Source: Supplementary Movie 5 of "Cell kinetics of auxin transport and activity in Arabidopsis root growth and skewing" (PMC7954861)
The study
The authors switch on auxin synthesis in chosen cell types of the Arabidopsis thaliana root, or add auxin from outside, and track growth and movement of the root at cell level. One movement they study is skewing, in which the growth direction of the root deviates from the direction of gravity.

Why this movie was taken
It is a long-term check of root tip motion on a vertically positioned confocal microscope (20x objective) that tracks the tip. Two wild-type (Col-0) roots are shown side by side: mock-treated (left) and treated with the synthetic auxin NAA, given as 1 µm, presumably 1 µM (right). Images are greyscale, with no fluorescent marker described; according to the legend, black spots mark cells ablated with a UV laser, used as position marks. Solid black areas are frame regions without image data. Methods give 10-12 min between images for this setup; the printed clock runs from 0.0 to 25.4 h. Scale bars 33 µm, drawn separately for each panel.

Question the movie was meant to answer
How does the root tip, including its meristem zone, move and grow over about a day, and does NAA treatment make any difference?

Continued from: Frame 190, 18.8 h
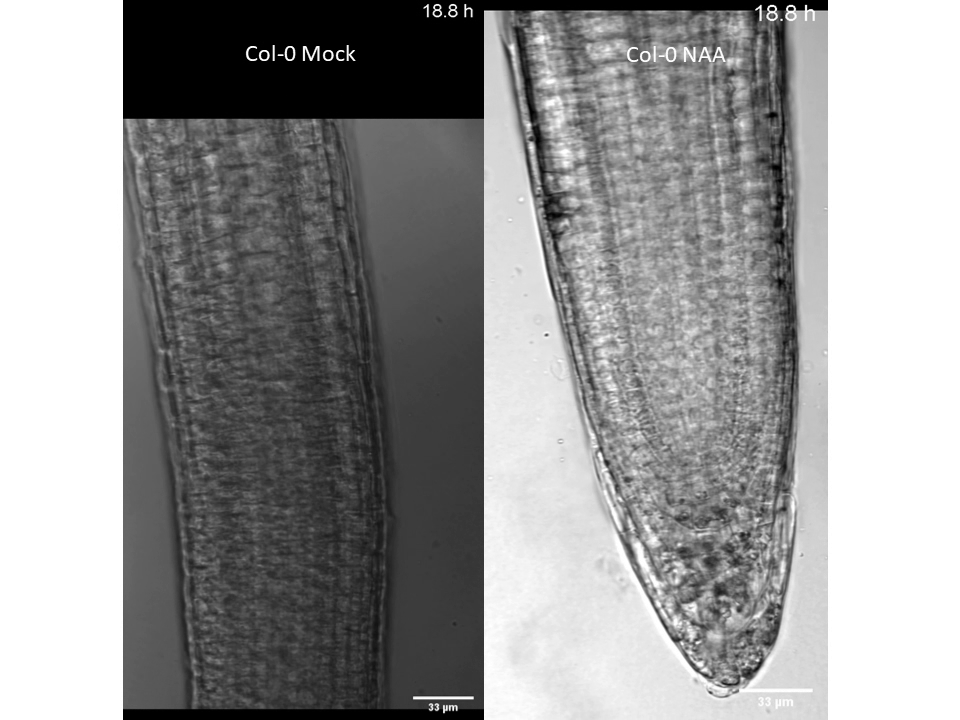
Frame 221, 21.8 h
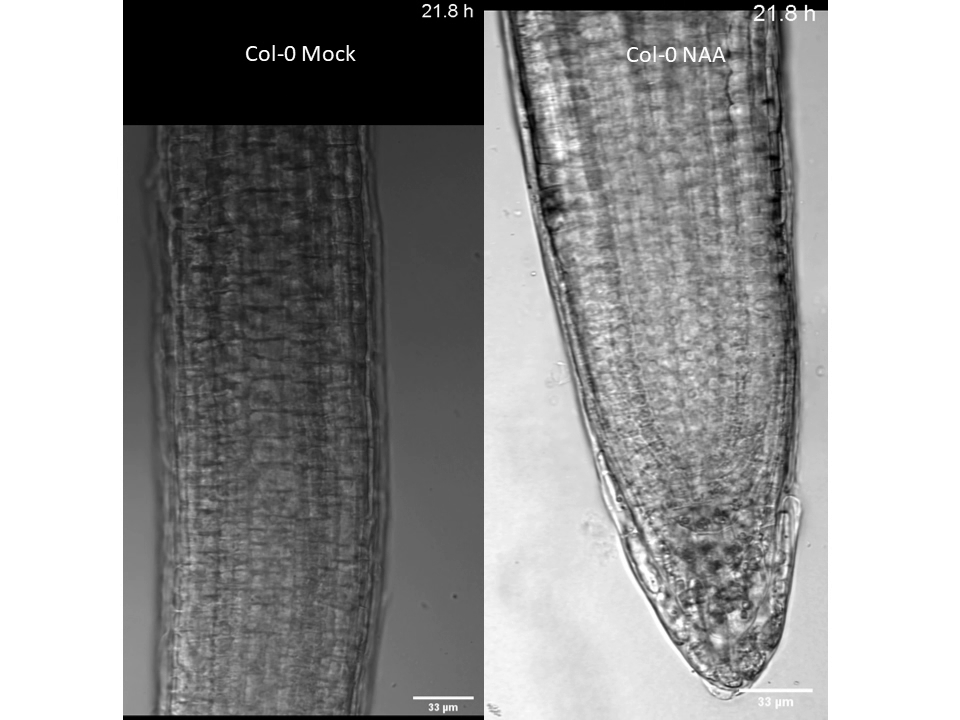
The mock root reverses its swing, so the pause near 18 h was another turning point. Its older visible tissue gradually rights itself, ending within a few degrees of vertical, while the younger end turns from near upright to roughly 3-5° past it, toward the opposite side. Both parts rotate by about 5° and the bend between them flattens only slightly, while the two flanks each lengthen by nearly a third in 3 h. The turn is therefore probably driven mainly from further shootward; a gravity correction with delayed auxin redistribution would do this, and an internal oscillation remains equally plausible. The flank bump shifts about 30 µm tipward in the view, so somewhat older tissue is now included, which helps explain the faster stretching.

The NAA root keeps its heading. Its meristem gains about 5 µm between the dark flank cell and the niche (near 3%), and the tissue shootward of that cell stretches about 7%, faster than in the preceding hours, so its growth may be recovering a little. Its lateral cap cells stand further off both flanks, consistent with continuing turnover. The lens-shaped patch now resolves into granular bodies, favouring an upper columella layer with plastids.

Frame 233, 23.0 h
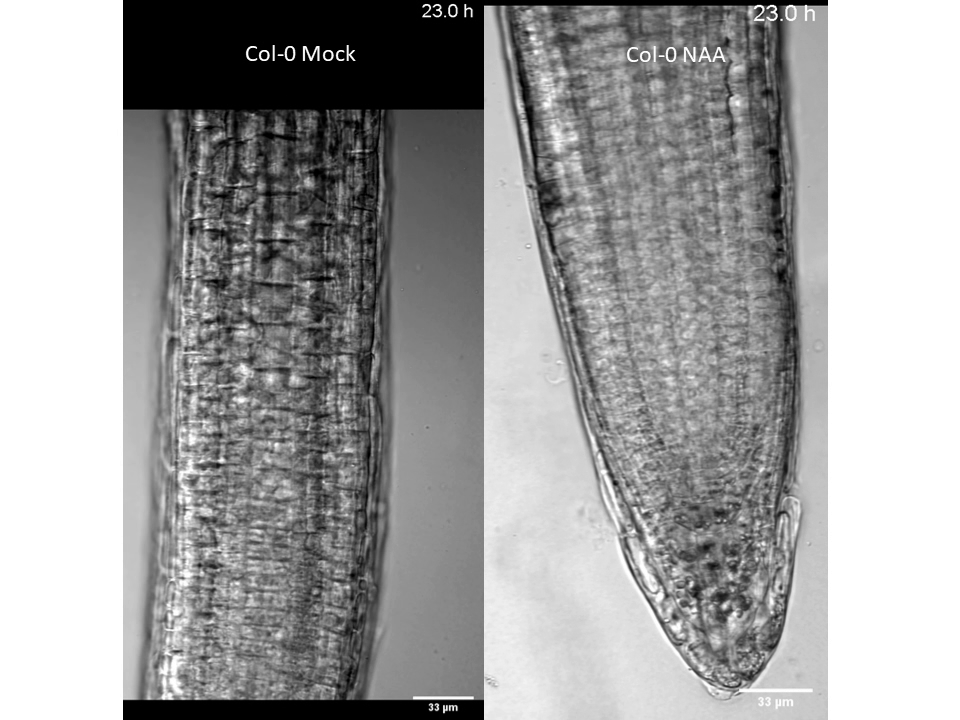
The mock root completes its swing through upright and begins leaning the other way, but slowly. Its older visible tissue eases from 1-2° on the former side to about 1° on the other, while the younger end reaches roughly 5-6°, only slightly further than before. Slowing near vertical again fits a weakening flank auxin difference with some carry-over, though an oscillation is still not excluded. Stacked inner cells lengthen too: one series of cross-walls spaced about 20 µm apart now sits nearer 23-24 µm, and the visible tissue as a whole stretches about 16% in 1.2 h, more at its older end. This fits cells nearing faster expansion as they age away from the niche.

The NAA root holds its heading but is not static: it lengthens about 1.5% between its dark flank cell and the niche, and nearly 4% in the tissue shootward of that cell. Particles on both sides slip shootward together by about 11-14 µm in 1.2 h. This shared motion strengthens the case for forward creep driven by growth further behind. Its loosened cap cells remain attached.

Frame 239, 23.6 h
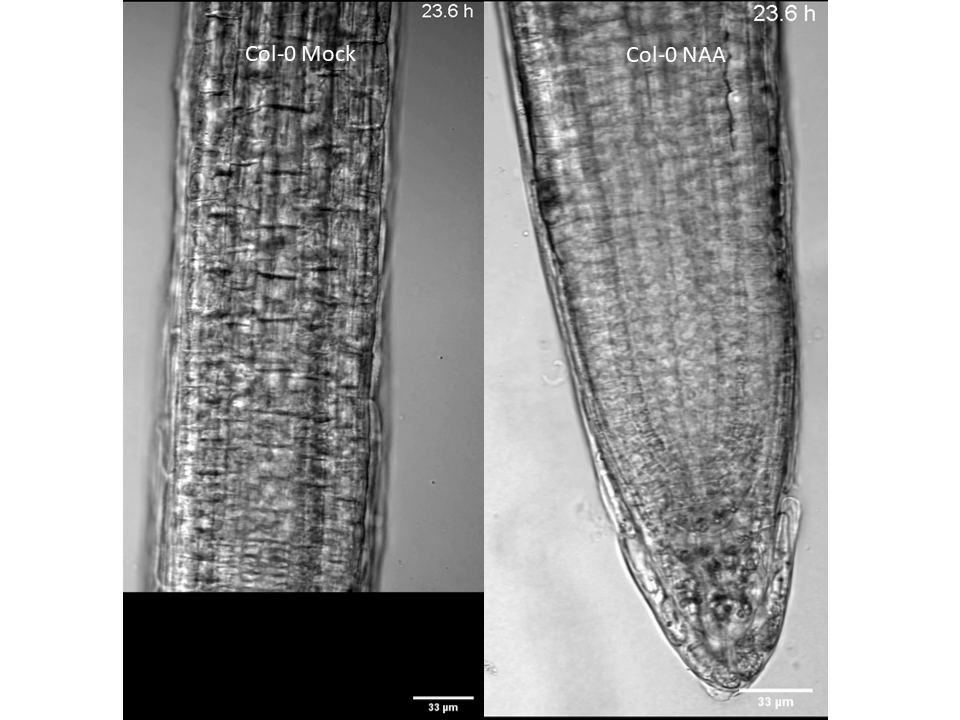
The mock root now shows cells passing from slow meristematic growth toward faster elongation. Measured from the persistent flank bump, one inner cross-wall further shootward moves away gradually from about 145 to 160 µm, near 10% in 0.6 h, while nearer the tip a matching stretch grows only about 5-6%. This gradient fits cells loosening their walls and taking up water faster as they age away from the niche, and supports the earlier hint from cross-wall spacing. The tracking shift brings older tissue into view and drops some younger tissue, so only shared landmarks count.

The older mock tissue tips from about 1° to roughly 3° past upright, while the younger end barely turns, so the axis straightens. The swing thus continues slowly, by slight unequal flank growth or carriage from behind.

The NAA root holds course and keeps lengthening slowly: about 2% in 0.6 h shootward of its dark flank cell and under 1% nearer the niche, a milder version of the same gradient. Particles on both sides slip shootward about 4 µm, consistent with continued slow creep.

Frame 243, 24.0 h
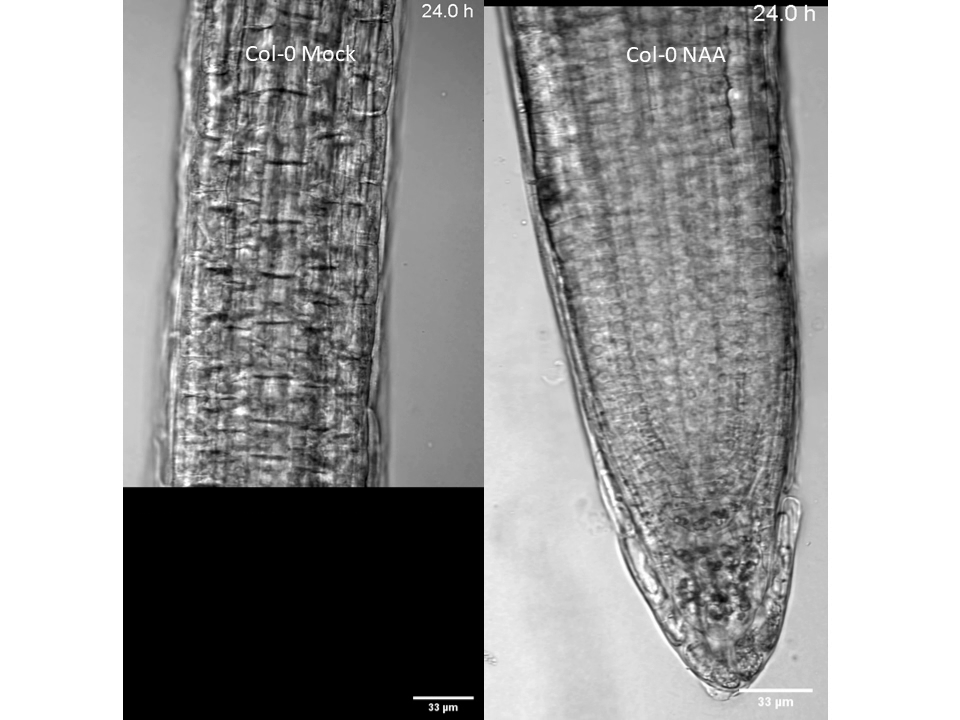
The mock root's maturing cells keep elongating, and the gradient seen in the last note continues. From the flank bump, the inner cross-wall further shootward moves away from about 162 to 174 µm, near 7-8% in 0.4 h, while a cross-wall closer to the bump separates only about 6%. A flank cross-wall spreads at a similar rate to the inner one, so outer and inner tissues are stretching together, as joined files should. Wall loosening and water uptake are probably accelerating as cells age away from the niche, though the difference between zones is small here. The mock root's lean stays near 3°, so its two flanks are probably growing almost equally. Its youngest tissue has left the imaged area, so any bending nearer the tip cannot be judged.

The NAA root does not turn and lengthens only slightly, about 1% shootward of its dark flank cell and half that nearer the niche. One nearby particle slips shootward about 5 µm, only weak support for continued creep.

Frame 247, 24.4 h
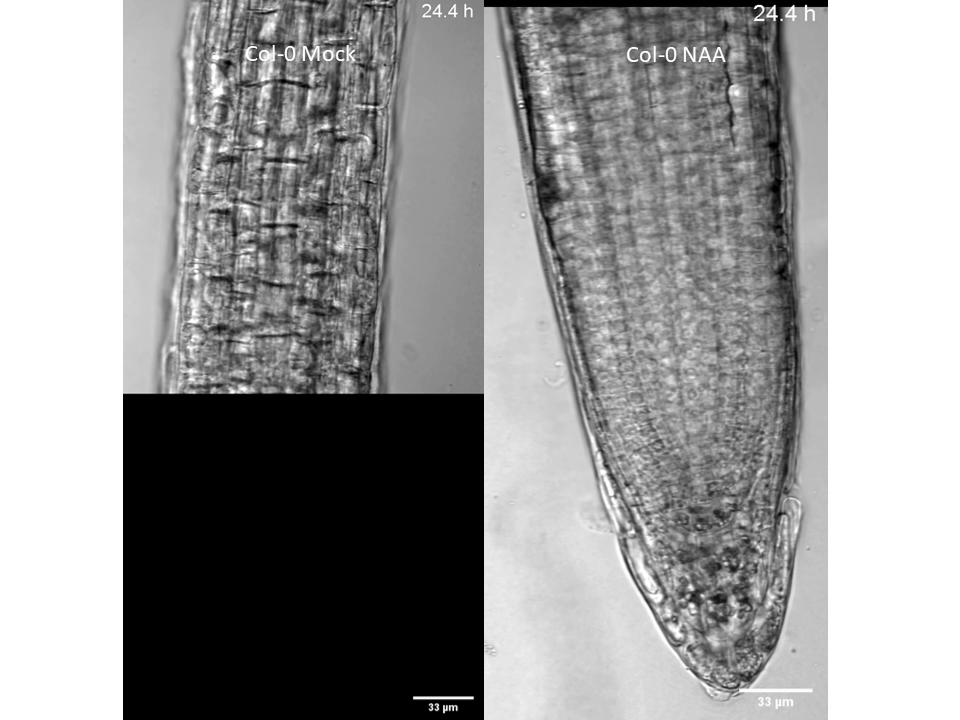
The mock root's older cells are elongating together, lengthwise and a little faster than before. Along one inner file, the gaps between four successive cross-walls each widen gradually by about 8-10% in 0.4 h, the longest from about 33 to 36 µm, while the root's width hardly changes. Lengthening without swelling is what turgor produces when walls yield mainly along the root axis; in other roots, transverse cellulose reinforcement does this. The shootward-to-tipward gradient I described is not evident in this short stretch, so these cells may be at a similar stage of entering rapid elongation. The lean stays near 3°, so the flanks are probably growing almost equally. The flank bump has now been carried out of the imaged area, so younger tissue cannot be compared.

The NAA root does not turn and keeps its slow pace, about 1% in 0.4 h shootward of its dark flank cell and less near the niche. A few particles slip shootward by roughly 2-5 µm, only weak evidence of creep. Its loosened cap cells remain attached.

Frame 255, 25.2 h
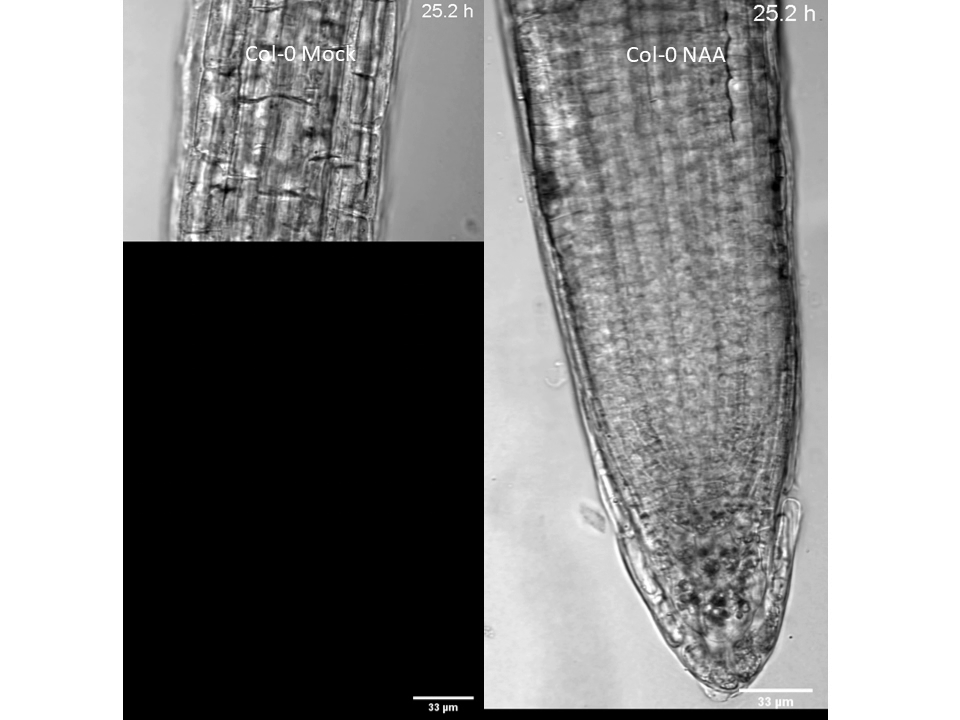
The mock root's cells are now growing fast and evenly, which looks like sustained entry into rapid elongation. In one inner file, the gap behind a curved cross-wall widens steadily from about 42 to 51 µm, near 20% in 0.8 h. The next gap tipward grows from about 36 to 42 µm in the first 0.6 h, at a similar rate, and then loses its far wall from view. Published wild-type roots reach about 26% per hour at 300 µm from the quiescent centre (PMC10671601), so this pace is normal elongation-zone growth. Root width hardly changes, so wall yielding remains directional; water is probably entering enlarging vacuoles, though these are not resolved here. The lean increases by at most 1-2°, near the measuring limit, so flank growth stays almost balanced. The imaged area continues to lose younger tissue, leaving the tip's heading unknown.

The NAA root does not turn and lengthens about 1% near the niche and 2-3% shootward of its dark flank cell in the same 0.8 h. Particles on both sides slip shootward by roughly 3-8 µm, again favouring slow creep driven from behind. The loosened cells still on the cap hold, while a small granular body comes to lie free beside one flank, possibly a shed cap cell.

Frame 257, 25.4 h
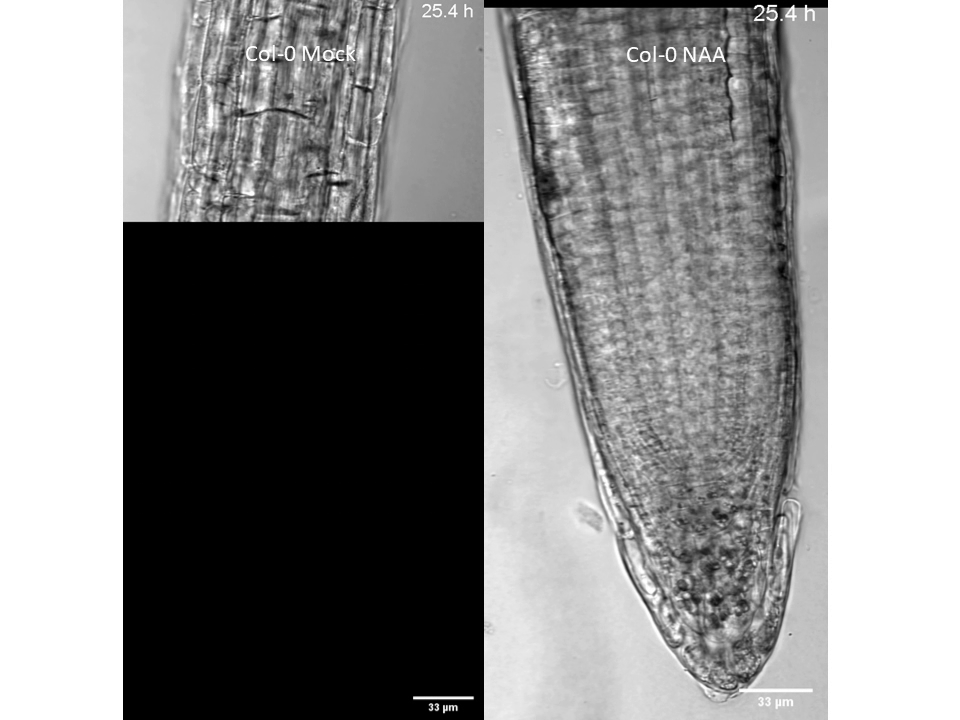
The mock root's maturing cells end the movie in sustained rapid elongation. In the inner file, the stretch from the curved cross-wall to the paired dark walls tipward lengthens about 5% in 0.2 h. A flank cell between two cross-walls stretches by a similar amount, and root width hardly changes. This matches the recent pace of about 20% in 0.8 h, so wall yielding is no longer obviously accelerating and stays lengthwise, with both tissues growing together. The lean does not measurably change.

The NAA root's change over this short step is near the measuring limit, and its nearby particles barely move, so this interval adds no evidence of creep. The different look of its columella granules is within what a focal shift could produce.

Over the day, the mock root rotated about its axis for the first 6-7 h and swung repeatedly to both sides, while the NAA root did not detectably rotate and only drifted about 6° one way. The fairest growth comparison is early, when both views held the meristem: between 4.6 and 7.8 h the mock tissue stretched about 15% and the NAA meristem about 2%. The final rates are not a fair comparison, because the mock view now holds older tissue, and each treatment rests on one root.

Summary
An Arabidopsis root grows as meristem cells divide and their descendants elongate shootward. Unequal auxin on the flanks, normally steered by the gravity-sensing columella, bends it.

The mock root first rotated about its own long axis: until about 6.5 h its cell files slid across the root, two sets in opposite directions, and then stayed in place. In the same hours it swung through upright near 3 h to a lean of about 15° by 6.2-6.6 h, and returned so that its young end pointed about 5° past upright by 11.0 h. After pausing near 13.4 h, it leaned about 12° by 17-18 h and reversed to near upright by 21.8-23.0 h, now without clear rotation. Its flanks grew clearly unequally in view at 4.6-7.8 h, when the upper one lengthened more; later swings were mostly carried from behind. Its tissue lengthened 5-6% per hour early on, and older cells entering view late reached about 20% in 0.8 h.

The NAA meristem lengthened about 3-4% in the first 1.4 h and slowed to under 1% per hour by about 5 h. Growth never stopped: it rose late to about 1.4% per hour near the niche and about 3% further shootward. Its files stayed in place, and its axis drifted slowly about 6° one way, mostly between 7 and 17 h.

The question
The movie answers this well for the meristem. Mock tissue rotated, swung repeatedly and lengthened about 15% between 4.6 and 7.8 h; the NAA meristem did not detectably rotate and lengthened about 2%. The file shifts between 1.4 and 6.5 h and the leans at 6.4, 11.0 and 18.0 h show the difference best. In the study's companion movie, laser marks likewise cross the mock root in opposite directions but keep their places under NAA.

NAA therefore probably suppresses rotation, swinging and growth, but there is one root per treatment here. The mock swings do not add up to a clear one-way skew. The mock apex left view early, and the 23.6-25.4 h comparison sets older mock tissue against NAA meristem. Laser marks in this movie are identified only tentatively.

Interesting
1. The mock root's axial rotation ended about when its first lean peaked, whereas the second lean, roughly 11 h later, came without it. Twisting growth may have driven the first swing, and gravity correction or an internal oscillator the later ones; skewing in other work goes with twisted cell files (PMC11579438). Confidence is high for rotation, low for the link. Marks on all faces, imaged in depth, with microtubule and starchless *pgm* mutants, would test it.

2. The NAA meristem's expansion faded over about 5 h and later partly recovered, although auxin inhibits root elongation within 2 min (PMC10264606). Meristem cells may respond by a slower route and then adapt. Confidence is moderate for the time course, low for the cause; treatment timing is not given. Following marked cells in both zones, with NAA washout and *tir1 afb* mutants, would help.

3. NAA cap cells bulged from 13.4 h yet most remained attached through 25.4 h; one granular body free beside the flank at the end may be a shed cell. Weak forward movement may have provided little shear. Confidence is moderate for retention, low for an NAA effect, since the mock cap was lost. Imaging whole caps with wall and cell-death markers would test this.

